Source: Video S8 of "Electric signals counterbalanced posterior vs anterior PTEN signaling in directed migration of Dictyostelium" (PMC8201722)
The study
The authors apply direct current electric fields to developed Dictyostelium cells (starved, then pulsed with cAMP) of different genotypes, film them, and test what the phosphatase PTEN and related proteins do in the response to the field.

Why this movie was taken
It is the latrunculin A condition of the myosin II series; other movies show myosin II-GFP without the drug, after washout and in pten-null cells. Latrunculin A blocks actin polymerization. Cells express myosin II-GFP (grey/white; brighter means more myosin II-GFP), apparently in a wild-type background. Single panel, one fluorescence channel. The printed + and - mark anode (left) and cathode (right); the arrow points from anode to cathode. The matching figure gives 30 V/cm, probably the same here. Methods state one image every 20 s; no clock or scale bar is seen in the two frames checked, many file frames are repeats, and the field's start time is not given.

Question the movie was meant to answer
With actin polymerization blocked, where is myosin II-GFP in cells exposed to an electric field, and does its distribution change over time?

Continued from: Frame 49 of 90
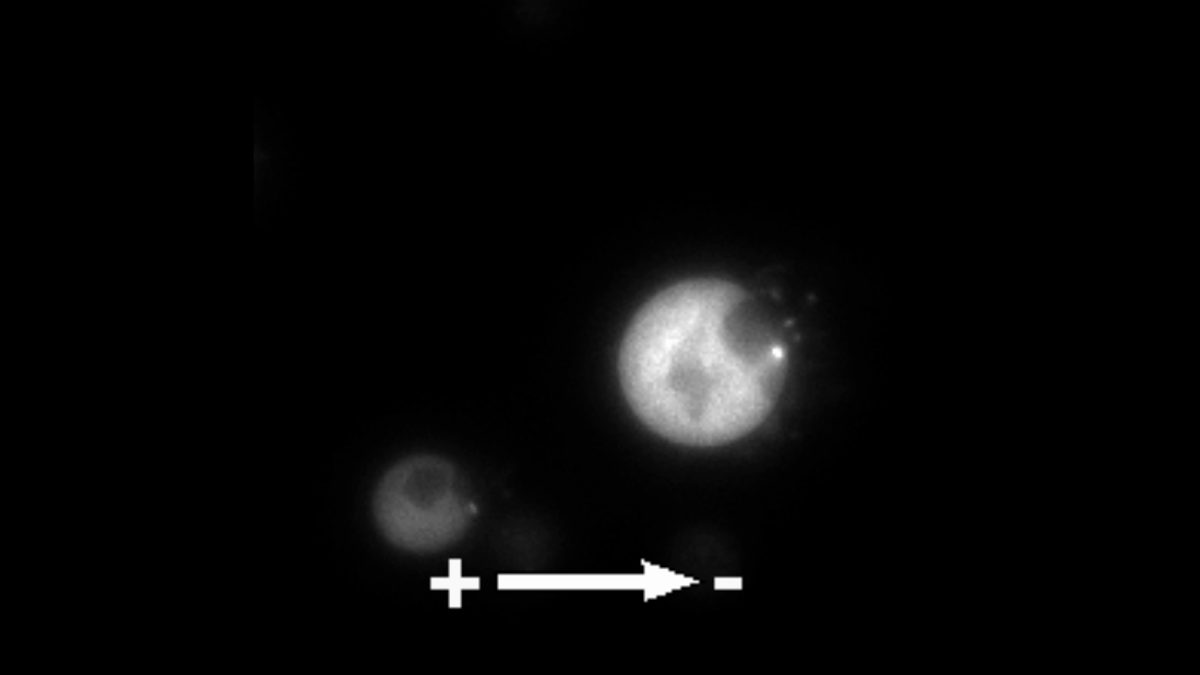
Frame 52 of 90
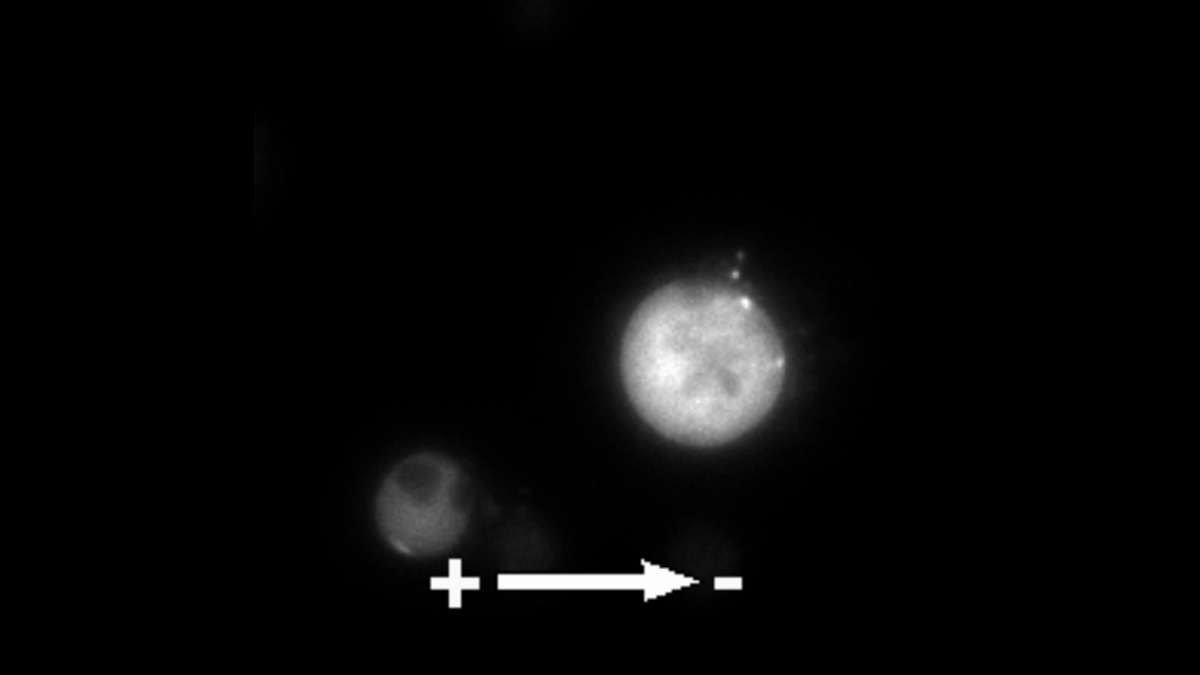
The brighter cell's cortical disturbance swings toward the top within one image, as its deep cathode-side pocket fills with myosin-rich cytoplasm and the outline becomes nearly round. A dense cluster now sits on the upper cathode-facing edge, two bright specks lie well outside it, and a shallow dim zone lies at the top. The cluster, the specks and the dim zone are each about 45° farther round than the lip cluster, specks and pocket just seen, so the simplest reading is that they were carried together, by the cell turning or its deformable surface slipping. New assembly of the cluster near the former upper lip is also possible, because a weak spot remains near the old lip position.

The pocket was reversible, as either an emptying vacuole or a healing bleb would be. The outer specks could sit on bleb membrane, membrane tethers or shed fragments, so specks are weaker evidence for blebs than I suggested.

The dimmer cell loses its cathode-edge spot, reopens a notch on that side and forms a streak on its lower anode-facing edge. The two cells now carry clusters on opposite sides, which undercuts the brief shared cathode bias of the clusters, while the pockets still favour that side.

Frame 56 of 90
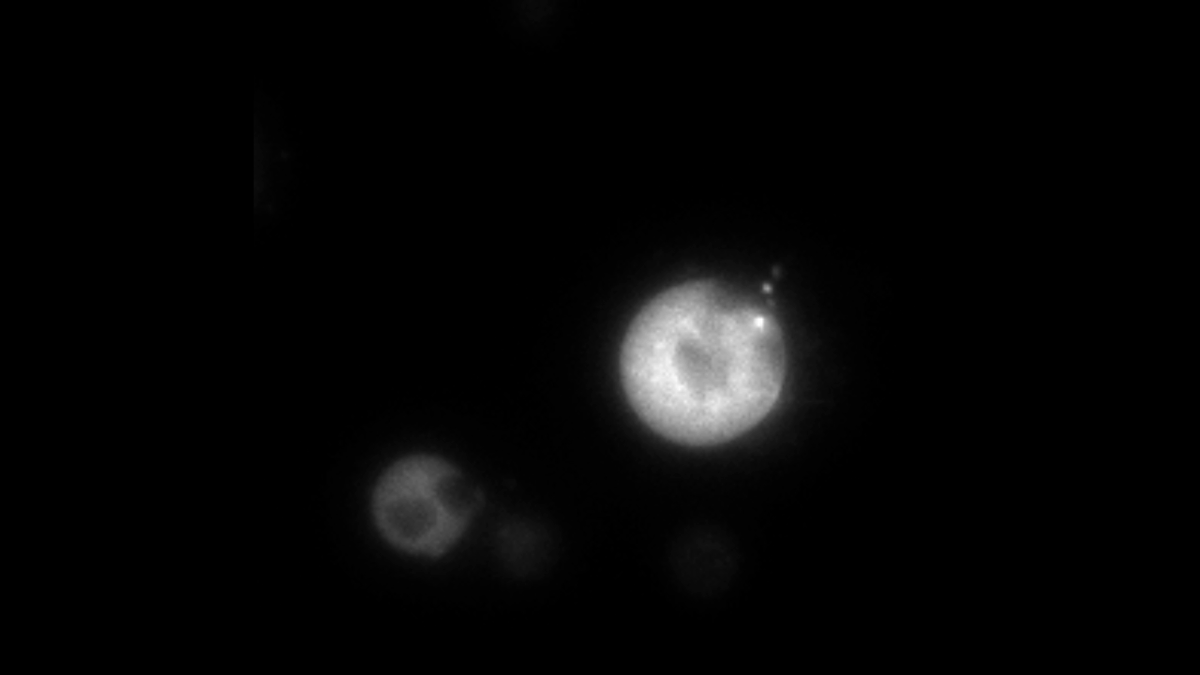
Myosin II in the brighter cell stays concentrated in one surviving cluster, which swings part of the way back toward the cathode along the upper margin and now lies slightly inside it. The outlying specks move the same way, and midway they form a string leading to the cluster. This makes loose shed fragments less likely: the specks probably sit on a tether or on bleb membrane with cortical remnants. The shallow dim zone beside them deepens into a notch and extends the same way, by about 20°, suggesting that the cortex turns locally or the cell rotates. The weaker cathode-edge spot disappears, and a probable nucleus becomes clear at the centre.

In the dimmer cell, the lower-edge streak appears farther toward the cathode, then disappears. Its probable nucleus moves from the top down the anode side, in the same rotational sense but opposite to the brighter cell's shift. The cathode-side pocket enlarges without following, so simple rigid rotation is not enough. Opposite senses in the two cells also argue against one flow or field force turning both.

Most myosin II remains cytoplasmic, with no polarized band. In other Dictyostelium cells latrunculin A stops the cortical flow of actin (PMC12849310), so these movements are unlikely to be ordinary actin-driven flow.

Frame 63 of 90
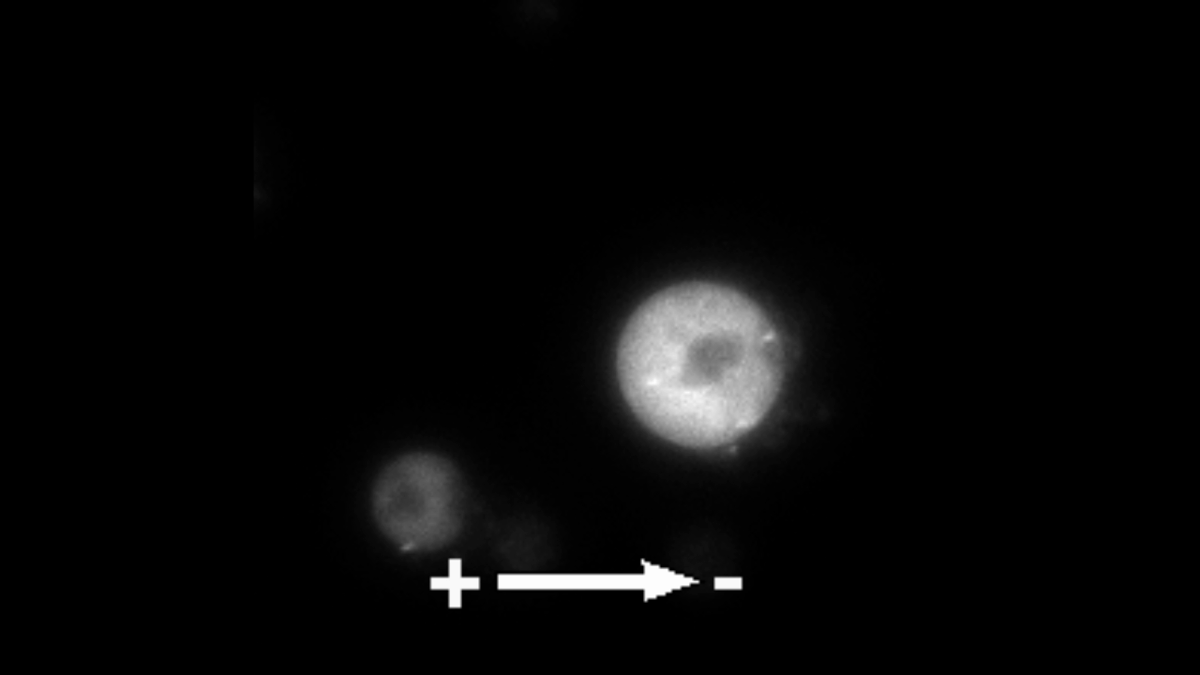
Myosin II in the brighter cell disperses from its dominant cluster and collects in several weaker ones, still without a polarized band. As the upper cathode-side notch deepens, the dense spot dims to a streak on its lower lip. The notch then refills, leaving a spot near that lip beside a small dark pocket. A spot seen midway on the cathode edge is replaced by a streak lower on the margin, and an outlying speck now lies closer to the bottom. This continues the latest direction of movement and probably reflects cortical drift or cell rotation, though new assembly could mimic it.

Faint specks now lie beyond much of the cathode-facing margin, and a faint haze of myosin II-GFP extends farther from the cell there than on the anode-facing side, so the single tether I suggested is too narrow; myosin-poor membrane carrying cortical remnants fits better.

The dimmer cell closes its notch, briefly opens a smaller one, and exchanges a lower cathode-facing spot for a lower anode-facing streak. The brighter cell meanwhile gains a new cluster on its anode side. Clusters thus form on both sides of both cells, which argues against shared field-driven polarity of myosin II.

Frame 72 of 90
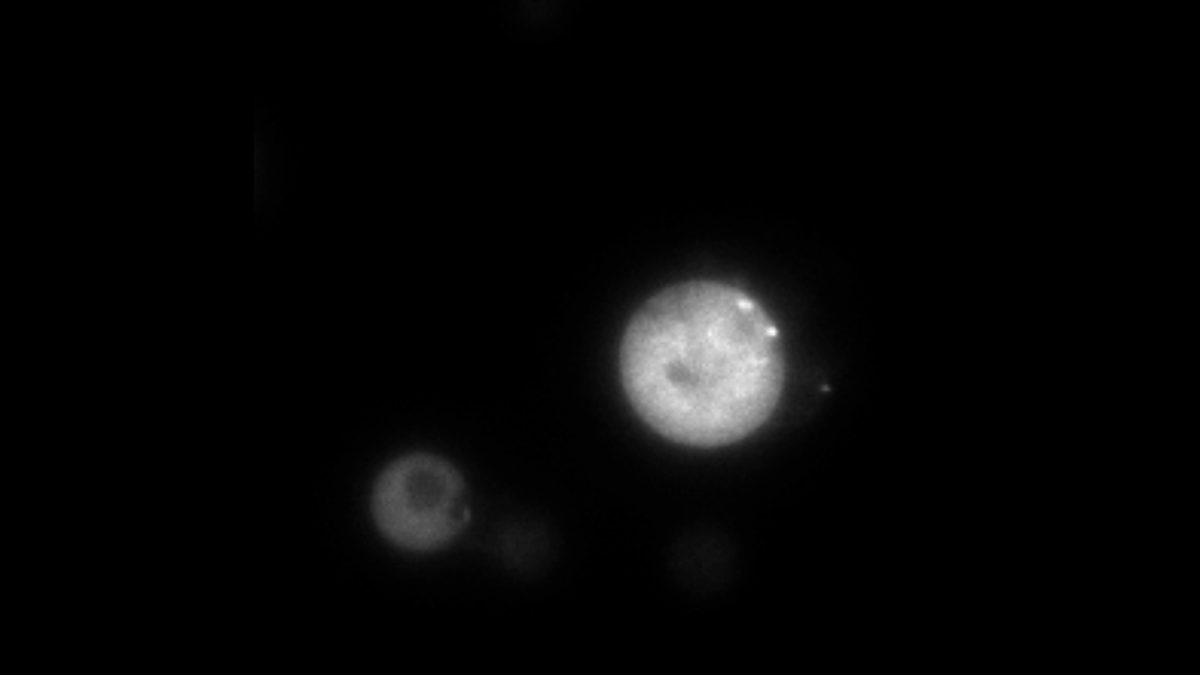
The brighter cell's cortical disturbance travels around its margin again. A myosin-poor pocket opens at the top, with myosin II on its cathode-side lip and irregular remnants beyond it. The pocket and lip spot then shift together toward the cathode, followed by refilling of the pocket and a round outline. The probable nucleus stays near the centre, where turning would move it little, so it does not separate whole-cell rotation from movement along the margin. A circulating bleb is possible, and vacuoles could still contribute.

Two dense clusters end on the upper cathode-facing edge beside a small dim pocket. They lie behind the travelling pair, so they are either new assembly on residual cortex or the spot and nearby speck swung back toward the top, as this cell's margin has already moved both ways. The anode-side cluster I cited vanished quickly.

The dimmer cell loses its lower streak, forms another beside a cathode-side indentation, and ends with a faint arc there. Both cells now have cathode-side clusters next to recent pockets. Local pocket formation may explain their placement, and a weak field bias acting on the pockets remains possible.

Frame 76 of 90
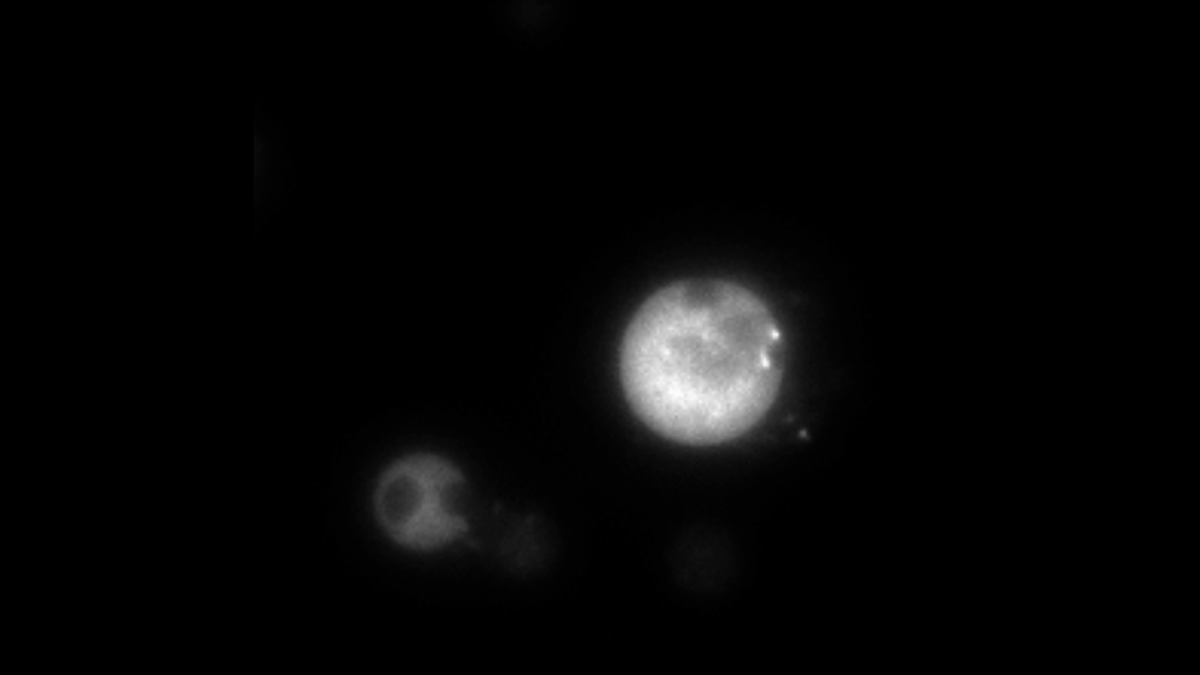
Myosin II in the brighter cell is again regrouping locally: of the two upper cathode-side clusters, the upper is lost, while the one nearer the cathode dims, then brightens almost in place. A new streak forms just below it, beside a small indentation, and the dim pocket behind the clusters widens. Filament turnover on residual cortex probably explains this, though focus may contribute to the dimming and recovery.

The outlying specks meanwhile move steadily down the cathode side, leaving that cluster behind. This supports circulation of a myosin-poor bleb membrane carrying remnants, separate from the cell-body edge. A new pocket at the top persists, and the central, probably nuclear compartment blurs into a broader dim region.

The dimmer cell loses its faint arc as its cathode-side indentation opens into a deep notch. Its lower lip trails faint myosin II outward, with a speck farther out, suggesting the same kind of bleb. Its probable nucleus crosses from the top to the anode side.

Cathode-side disturbance persists in the dimmer cell even as its nucleus moves, so its pocket keeps its side while its contents do not. Most myosin II remains cytoplasmic.

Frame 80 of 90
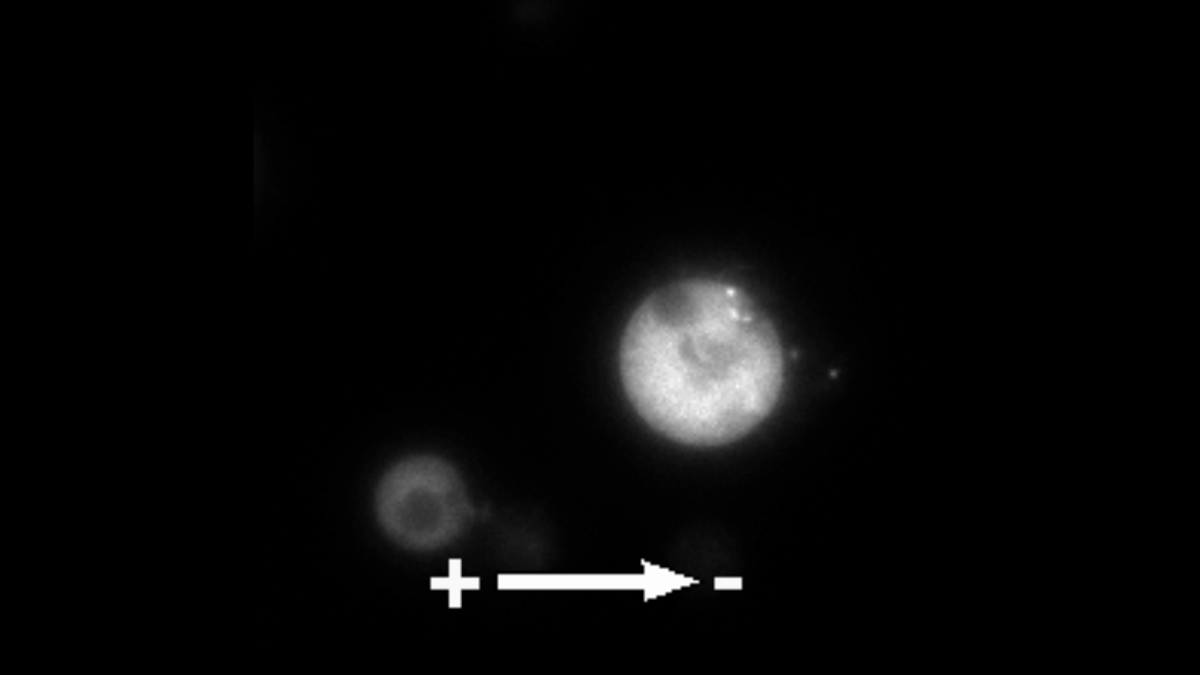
The brighter cell's cortical disturbance swings toward the top and anode as a loosely connected unit, the sense it took once before. Its two myosin II clusters travel from the cathode-facing edge toward the top, weakening as the lower one becomes a small branched streak. The outlying specks climb the cathode side and the top pocket shifts toward the anode, all in the same sense, by about 40° for the clusters and about 30° for the specks and pocket. The clusters travel somewhat farther around the cell than the others, so this suits cell turning together with some drift of a deformable surface better than rigid rotation alone. The separation I drew between bleb remnants and cell-body clusters now looks too sharp: they may share membrane or residual cortex.

The dimmer cell refills its notch and regains a round outline, leaving a faint trace beyond its cathode edge. Its probable nucleus moves from the anode side to low centre, suggesting turning in the same sense.

The brighter cell's margin has thus gone back and forth while the field axis stayed the same, so the field direction does not set the direction of turning. Most myosin II stays cytoplasmic, and the dimmer cell has no strong cluster matching its neighbour's.

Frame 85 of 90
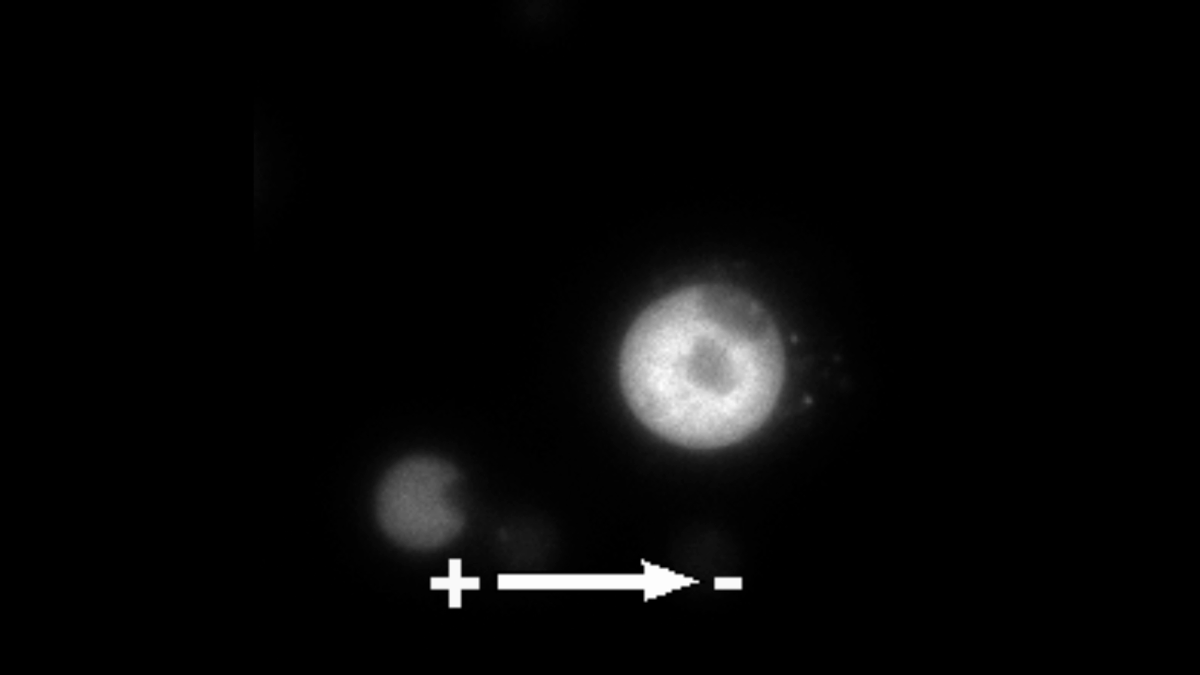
Myosin II in the brighter cell loses its last strong clusters and becomes almost entirely cytoplasmic. Both clusters near the top are gone by midway, leaving only faint traces at and beyond the edge. Filament disassembly probably explains this, although the sharper, probably nuclear compartment suggests that focus or cell orientation also changed.

The same cell's top pocket shrinks and fills while a dim zone on the upper cathode-facing side expands into a broad pocket. Filling at one site and opening at another fits this better than one pocket travelling. The outermost speck moves down and inward, while one near the margin first moves slightly up, so the loosely connected unit I proposed does not hold together here.

The dimmer cell's probable nucleus leaves view, then a deep cathode-side notch reopens. Both cells end with cathode-facing pockets, as they did at many earlier moments, so a bias of the pockets toward the cathode is now well supported in these two cells, although its cause is not. Neither shows a polarized myosin II band. The dimmer cell's outline is by now about a fifth narrower than at the start, against a few percent in its neighbour; it may have shrunk, or it may be seen above or below its widest plane.

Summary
In crawling Dictyostelium, actin pushes the front while myosin II filaments on the rear and side cortex pull the tail in. Latrunculin A removes most F-actin, so these cells stay round and nearly stationary, and myosin II-GFP remains mostly cytoplasmic throughout. Numbers in brackets are frames; the file holds 39 different images, about 13 min if each is 20 s apart and none was skipped.

Myosin II still formed small edge clusters that came and went: cathode-side spots in both cells (1), a large anode-side patch in the brighter cell (14–25), top clusters (29–38), pocket-lip clusters (38–63) and paired clusters that moved toward the top and vanished (72–85). This probably reflects filament assembly and disassembly on residual cortex, with some loss through focus changes.

Both cells repeatedly opened and refilled myosin-poor pockets, mostly facing the cathode, and probable nuclei shifted. The brighter cell's pockets, clusters and outer specks swung back and forth around its margin: toward the top (49–52), back (52–60), toward the cathode (65–69) and toward the top again (76–80). I variously favoured blebs, vacuoles and rotation; none explains everything. The dimmer cell's outline narrowed by about a fifth, through shrinkage or a change in focal plane.

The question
With actin polymerization blocked, myosin II-GFP was mainly cytoplasmic, and no sustained crescent or band formed toward either electrode (1, 20, 38, 63, 85). Its distribution did change, but through brief local clusters on various sides: anode-side in both cells at 20, mainly top in the brighter cell at 38, both sides of that cell at 63, and nearly none at 85. In companion movies, cells without the drug keep myosin II on the anode-facing rear, and after washout what is probably the same pair regains activity: a clear anode-side band appears in its brighter cell about 240 s in. Loss of the band is therefore reversible, which supports cortical polarization of myosin II needing actin polymerization.

The movie answers clearly for location, less so for the field's effect: only two cells are clear, and the field's start is unknown. The polarity labels blink on a fixed rhythm (four images on, three off), as they also do in the undrugged movie while polarity holds, so they do not show the field switching.

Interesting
1. Myosin-poor pockets faced the cathode in both cells: in about 19 of 24 images with a clear pocket in the brighter cell, and in essentially all of about 20 in the dimmer one (20, 38, 85). Exceptions were at the top or just anode-side of it (9, 76–83). The field may weaken membrane–cortex attachment or bias vacuole position there. Moderate confidence in the bias, low in the cause; reverse the field and score many cells, with no-field controls.

2. Clusters often sat on pocket lips (38–63), and specks lay beyond the brighter cell's edge (63, 85), with a faint haze reaching farther out on the cathode side. Myosin II may mark residual cortex, with remnants carried on bleb membrane; in crawling cells, myosin clusters accompany cortex gaps where blebs start (PMC9037949). Contractile vacuoles or shed fragments are possible. Moderate confidence in the association, low in the cause; image membrane, F-actin and contractile-vacuole markers together in 3D, and test assembly-defective myosin II.

3. Pockets, clusters and specks swung around the brighter cell in both senses (49–80). Ordinary actin-driven cortical flow is unlikely, since latrunculin A stops it in other Dictyostelium cells (PMC12849310). Cell turning, a circulating bleb or surface slip could do it; in the companion latrunculin A movie of PTEN-GFP, a small membrane knob also changes position back and forth around a round cell. Low confidence; track surface beads and a nuclear marker in fast 3D imaging.

